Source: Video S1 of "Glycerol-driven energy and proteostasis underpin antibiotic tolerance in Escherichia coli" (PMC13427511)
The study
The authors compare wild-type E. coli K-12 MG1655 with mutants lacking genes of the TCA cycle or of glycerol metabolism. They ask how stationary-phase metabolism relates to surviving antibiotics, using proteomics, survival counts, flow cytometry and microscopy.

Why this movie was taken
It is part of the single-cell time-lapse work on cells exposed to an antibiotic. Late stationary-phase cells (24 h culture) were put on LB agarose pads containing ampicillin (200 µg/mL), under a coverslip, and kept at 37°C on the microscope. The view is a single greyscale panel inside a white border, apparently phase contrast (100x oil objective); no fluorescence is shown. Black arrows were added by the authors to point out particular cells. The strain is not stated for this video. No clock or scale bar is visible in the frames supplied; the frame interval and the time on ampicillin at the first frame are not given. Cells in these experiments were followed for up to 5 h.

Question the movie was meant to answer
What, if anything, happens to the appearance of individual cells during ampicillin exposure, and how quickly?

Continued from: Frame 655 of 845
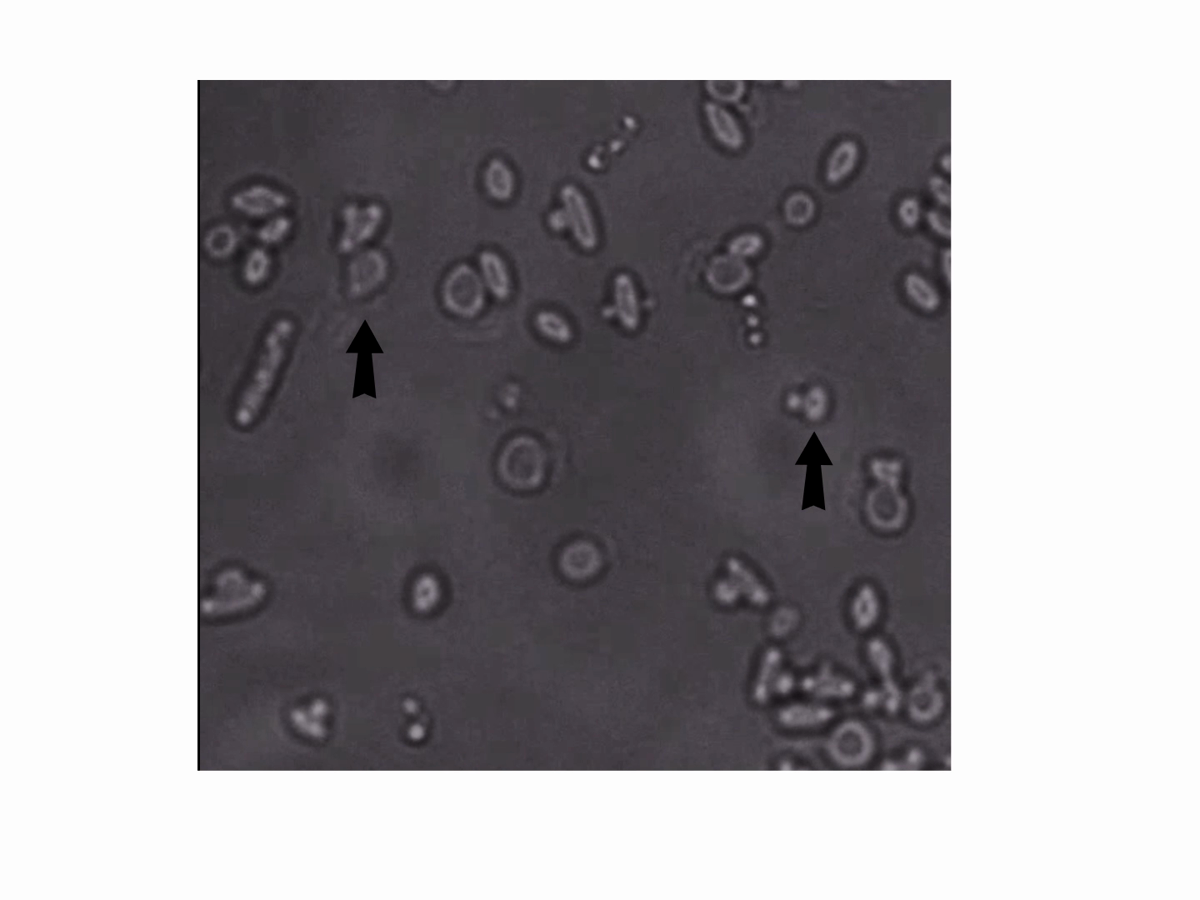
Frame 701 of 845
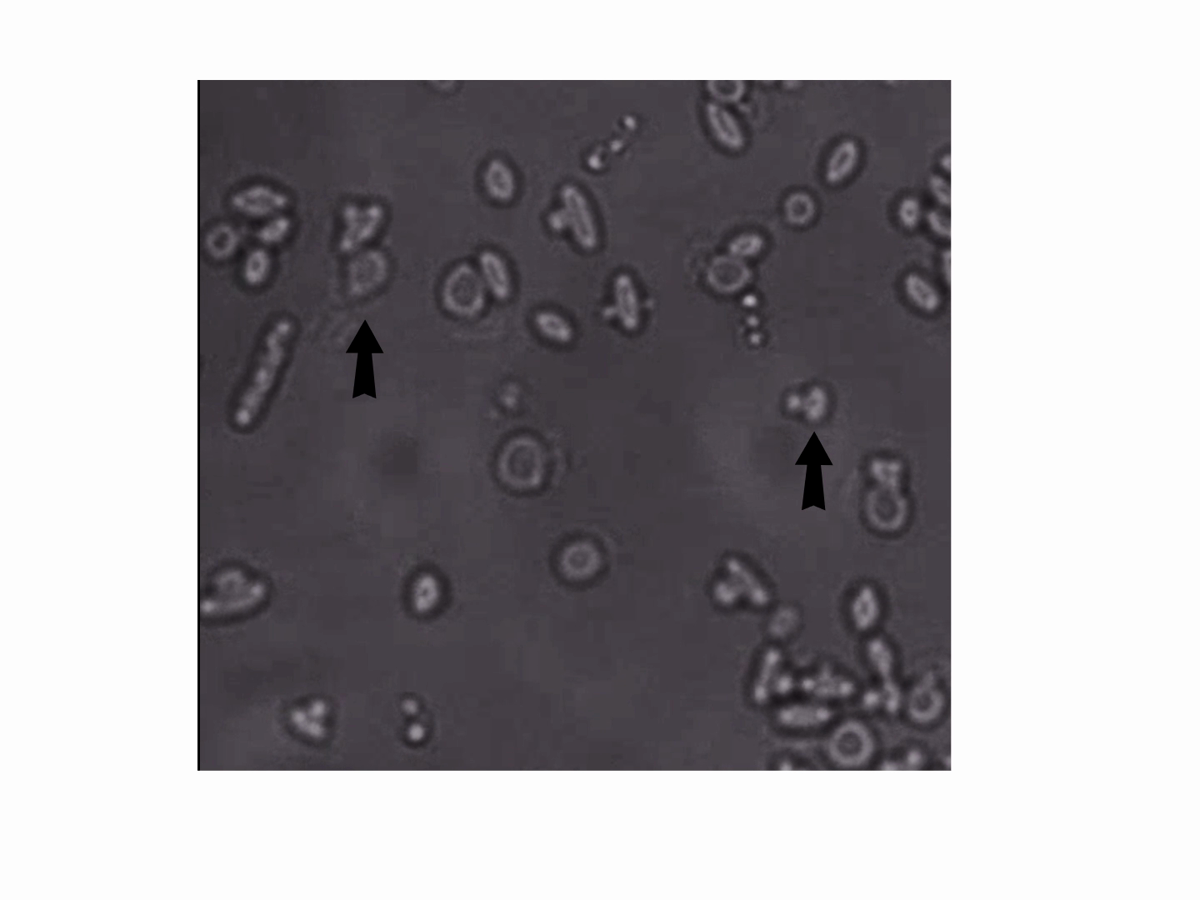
The population stays arrested: no sphere bursts, no bulge tears, and no rod elongates, divides or gains a bleb. The arrowed rod's remnant rounds a little more as the tip of the former rod retracts, leaving a short pale oval with one blunt corner, while its area stays the same. That is membrane relaxation without swelling. The arrowed tapered cell keeps its bleb beside a dense body, so its wall breach does not visibly progress.

The two free spheres below the arrowed rod also hold their size, and the difference between them persists: one has a pale, uneven interior and the other is smaller and more evenly filled. If both were sealed and taking up water they should swell, so the first is probably a leaky ghost and the second may still be sealed and osmotically balanced, though contrast alone cannot prove either. The compact rods without bulges show no regrowth, as expected under continued ampicillin whether they are dormant or dead. With the frame interval unknown, this plateau gives no minimum survival time for any of these forms.

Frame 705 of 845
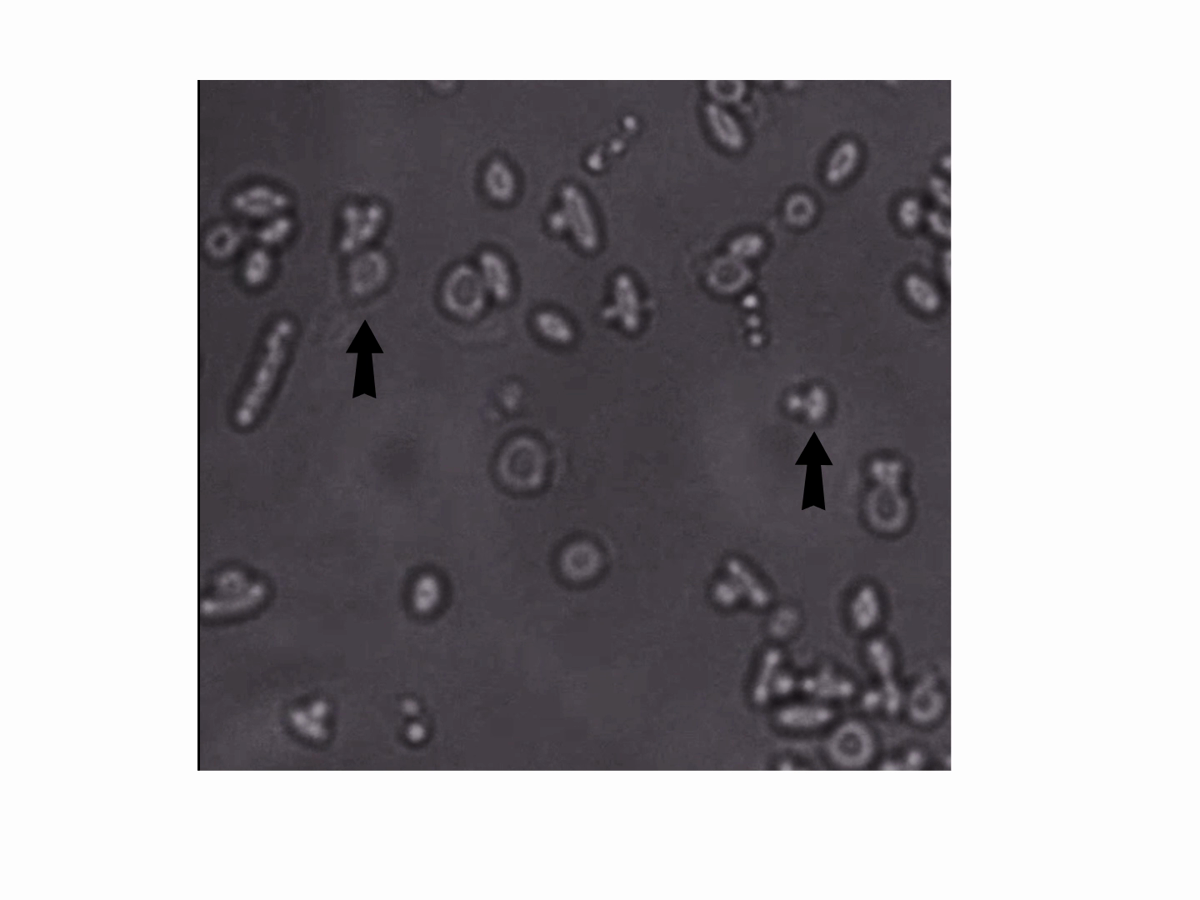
The population stays arrested over these few frames: no sphere bursts, no bulge tears, and no rod elongates, divides or gains a bleb. All the cells shift together briefly and return, as expected from movement of the field and not from cell motility or swelling. The arrowed rod's remnant keeps its pale, tapered outline, and the arrowed tapered cell keeps its bleb, so neither breach visibly progresses.

The keyhole-shaped cell below the tapered one also holds its form, a large rounded sac joined to a lobed, denser end. If the sac is membrane that escaped through a wall gap, the denser end is probably cytoplasm still held by residual wall, and the unchanged junction suggests that little material is now flowing between them. That fits low pressure across the membrane, but so short an interval cannot separate a sealed, balanced cell from a leaky one.

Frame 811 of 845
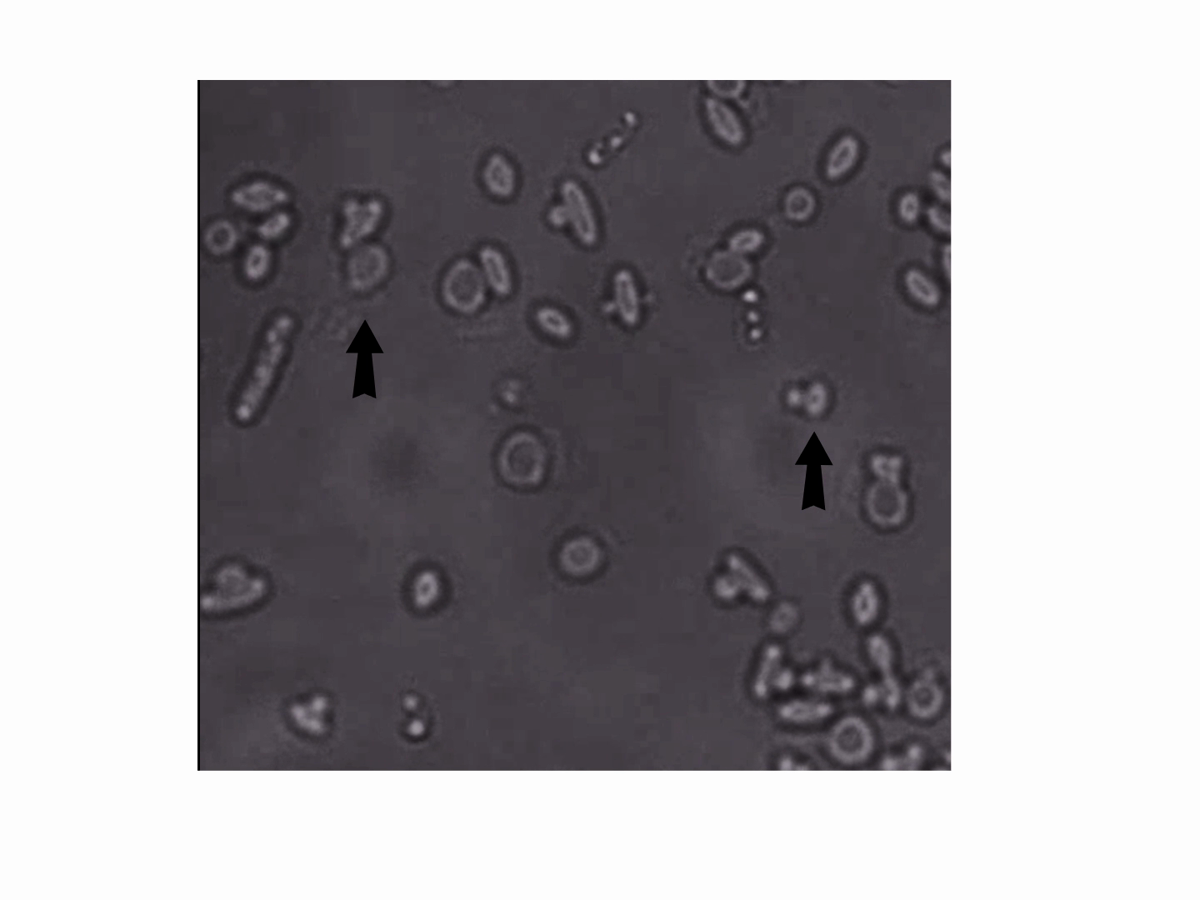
The population stays arrested: no sphere bursts, no bulge tears, and no rod elongates, divides or gains a bleb. The arrowed rod's remnant looks smoother and more evenly filled at the end, but the large spheres and intact rods lose internal texture and change edge contrast with it, so this is focus, not further rounding or emptying. The arrowed tapered cell keeps its bleb, with no sign that its breach is widening.

The granule rows are just as stable. Their beads keep their order and spacing along a line about as long as a rod, whereas freely diffusing particles would scatter. They are probably condensed cytoplasm or aggregates held by residual envelope, or pinned between the agarose and coverslip, and so remnants of cells that failed before the movie began. Compact rods without bulges remain unchanged too, but without regrowth after drug removal this cannot show survival.

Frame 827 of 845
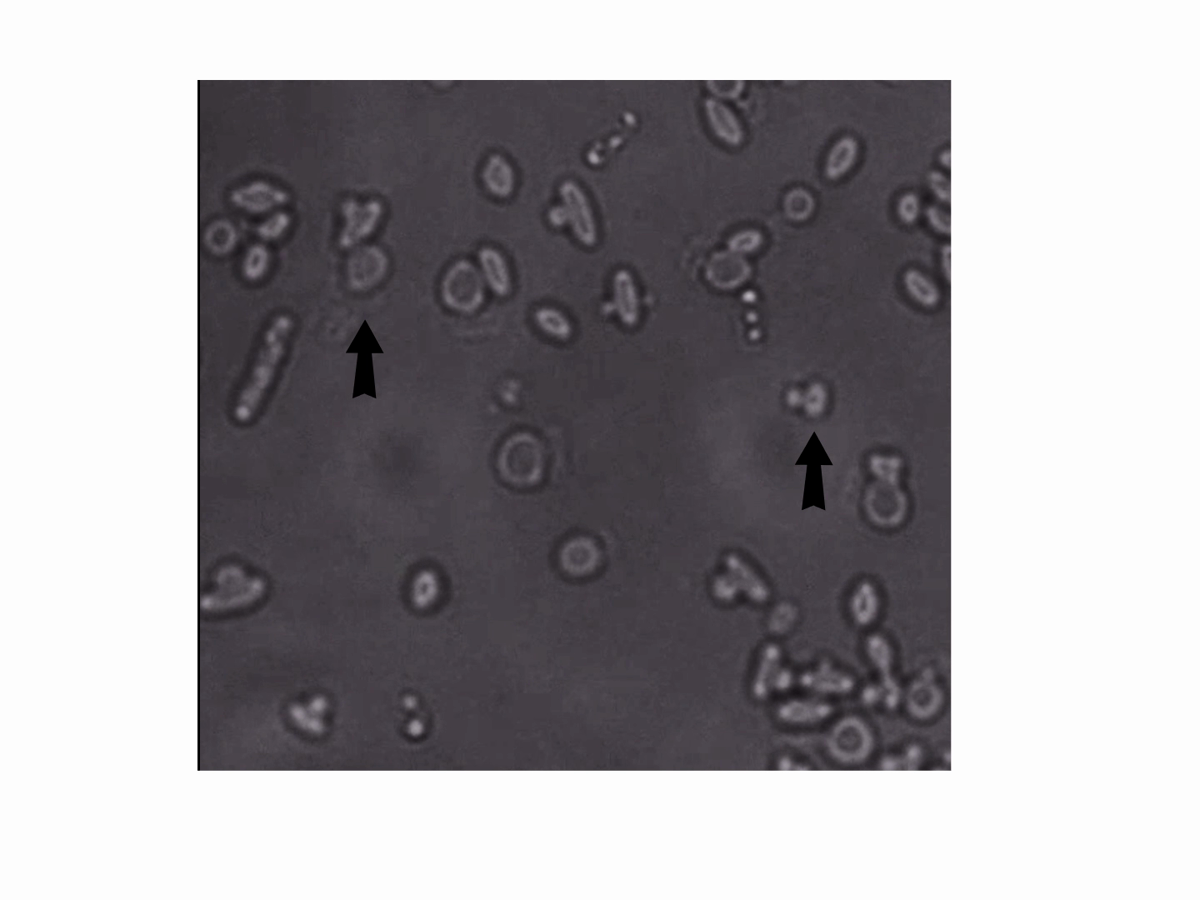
The population stays arrested: no sphere bursts, no bulge tears, and no rod elongates, divides or gains a bleb. The arrowed rod's remnant keeps its pale, rounded oval outline and the arrowed tapered cell its bleb beside a dense body, so neither breach visibly progresses. Small changes in edge contrast are shared by the spheres and the intact rods, which is focus and not recovery of contents.

The cells also show no filamentation, here or in the earlier intervals. In other work, low β-lactam doses that mainly block the septal enzyme PBP3 let E. coli grow into long filaments, whereas high doses also hit the synthases PBP1a and PBP1b and lead to bulging and lysis. Bulges and spheres on short cells fit the second pattern, as expected at 200 µg/mL, with walls probably failing before much elongation. The long granular rod could have lengthened before the movie began, but it has not grown since.

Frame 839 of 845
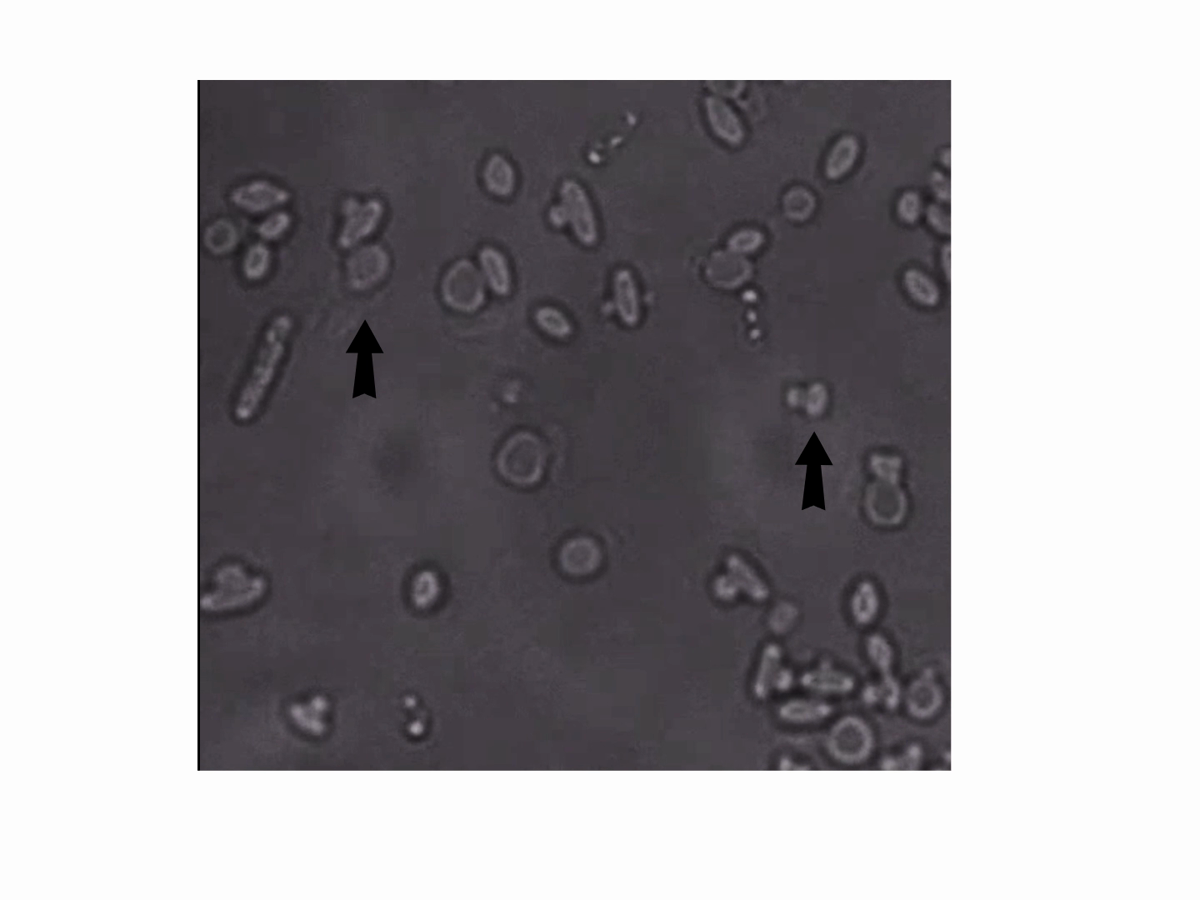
The population stays arrested: no sphere bursts, no bulge tears, and no rod elongates, divides or gains a bleb. The arrowed rod's remnant keeps its pale, rounded oval outline, and the arrowed tapered cell keeps its bleb. The spheres and the keyhole-shaped cell's sac look fainter and less sharply bounded late in the interval, but compact rods and granule rows soften at the same steps, so this is image quality and not leakage.

So late in the movie, the bulged and spherical forms look long-lasting under the drug and not like brief stages before bursting, although without a known frame interval they cannot be called end states. In other work, the outer membrane is a load-bearing layer that helps *E. coli* withstand turgor (PMC10469335), so it may be helping to hold these cells together where the wall has failed. The compact rods without bulges may have avoided damage by making little new wall, but they could equally be dead, and an unchanged outline cannot tell which.

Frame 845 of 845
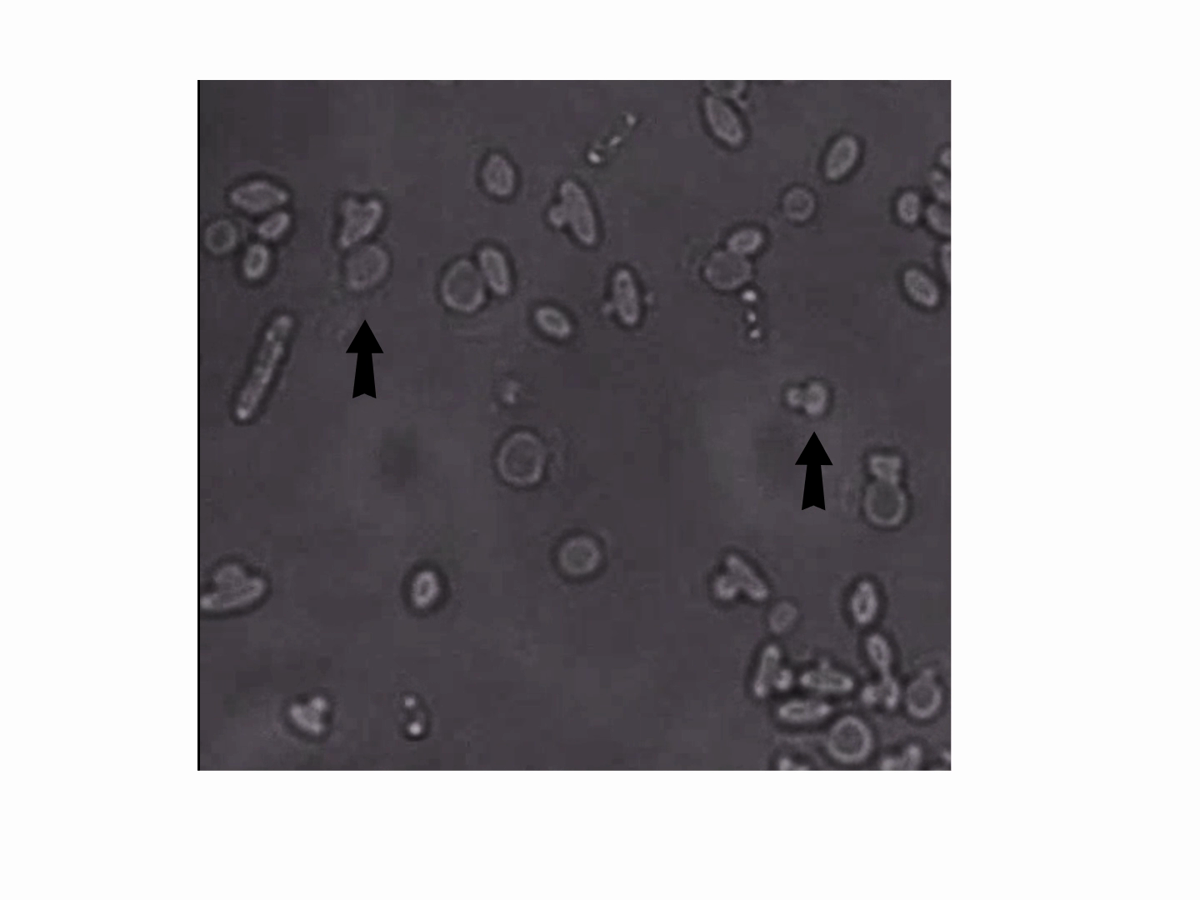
The population ends the movie arrested: no sphere bursts, no bulge tears, and no rod elongates, divides or gains a bleb. The arrowed rod's remnant stays a pale, rounded oval beside its bulged neighbour, now resembling the spheroplasts present from the start, and the arrowed tapered cell keeps its bleb.

Across the whole movie, the clear wall failures are those of the two arrowed cells. Both opened as a sudden bleb from one flank; the tapered cell stopped there, while the rod emptied into its bleb and slowly rounded up. Both came after a long interval with no visible elongation. The rod's compact outline gave no warning, whereas the tapered cell's bleb came out where its flank had been pointed since the first frame. Ampicillin probably needs only limited wall turnover to open a breach, after which low pressure across the membrane lets the damaged body persist.

Recording stops here and the frame interval is unknown, so neither these forms nor the unbulged rods can be called dead or tolerant without a test of regrowth.

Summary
*E. coli* resists turgor with a peptidoglycan wall that synthases extend while hydrolases cut it. In other work, ampicillin blocks crosslinking, so a cell that restarts wall turnover can open gaps through which its membrane escapes. At frame 1 many cells already carried bulges or had become spheres, probably because the drug had acted earlier.

The two arrowed cells kept their length, without visible elongation, until each suddenly extruded a bleb from one flank. The tapered cell blebbed between frames 333 and 335, at a spot where its flank had been slightly pointed since frame 1, and kept a small bleb beside a dense body to the end. The rod blebbed near midcell between frames 393 and 395. Its body shrank to little more than half its length by frame 399 and to about 40% by frame 425 as the bleb swelled. The stump was then slowly absorbed, and the remnant rounded from a dumbbell into a pale oval by about frame 700, which persisted to frame 845. Sac and stump together kept about the rod's area, so this was conversion to a spheroplast-like body and not lysis. The other cells held their form. Field-wide sharpness changes explain the fading of spheres, including the one that nearly vanished at frame 69 and later returned intact.

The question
The movie answers this partly. It shows clearly that individual cells can change appearance under ampicillin: unbulged at frames 1 and 319, the arrowed cells are blebbed or have lost rod shape at frame 425. Most other cells barely change, whether already damaged or still compact. Each breach opened within two frames after more than 330 frames of stillness. The rod then lost nearly half its length within about six frames, while its rounding took about 300. How quickly this happens in minutes cannot be said, because the frame interval and prior drug exposure are unknown. The movie shows no complete lysis and cannot report viability, tolerance or any strain effect.

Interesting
1. Two cells in one field began to fail in the same way but ended differently: a small bleb on a dense body, and a rod that emptied into its bleb. The size of the wall gap, or continued wall digestion, may decide which. The difference is clear, the cause a guess. Fluorescent D-amino acids with membrane and cytoplasmic markers could locate the gap, show whether it widens, and test whether a pointed flank like that of the tapered cell marks thin wall.

2. Bulged cells and spheres persisted without bursting from frame 1 to 845. In other work, growing *E. coli* bulged by another β-lactam, cephalexin, typically lysed within about 3 minutes, but lasted tens of minutes when osmotically stabilised (PMC8372035). The cells here may be sealed with low turgor, stabilised by outer membrane, or already leaky. Persistence is secure in frames, the state unknown. Propidium iodide, a membrane-potential dye and osmotic shifts would separate these, and drug washout would test for regrowth.

3. Both arrowed cells failed without visible elongation, their lengths steady to within a few percent beforehand. Wall turnover might resume before net growth, or hydrolases might act alone. Growth before frame 1 is unseen. Measuring wall incorporation and cell length from first drug contact, with hydrolase mutants, would test this.

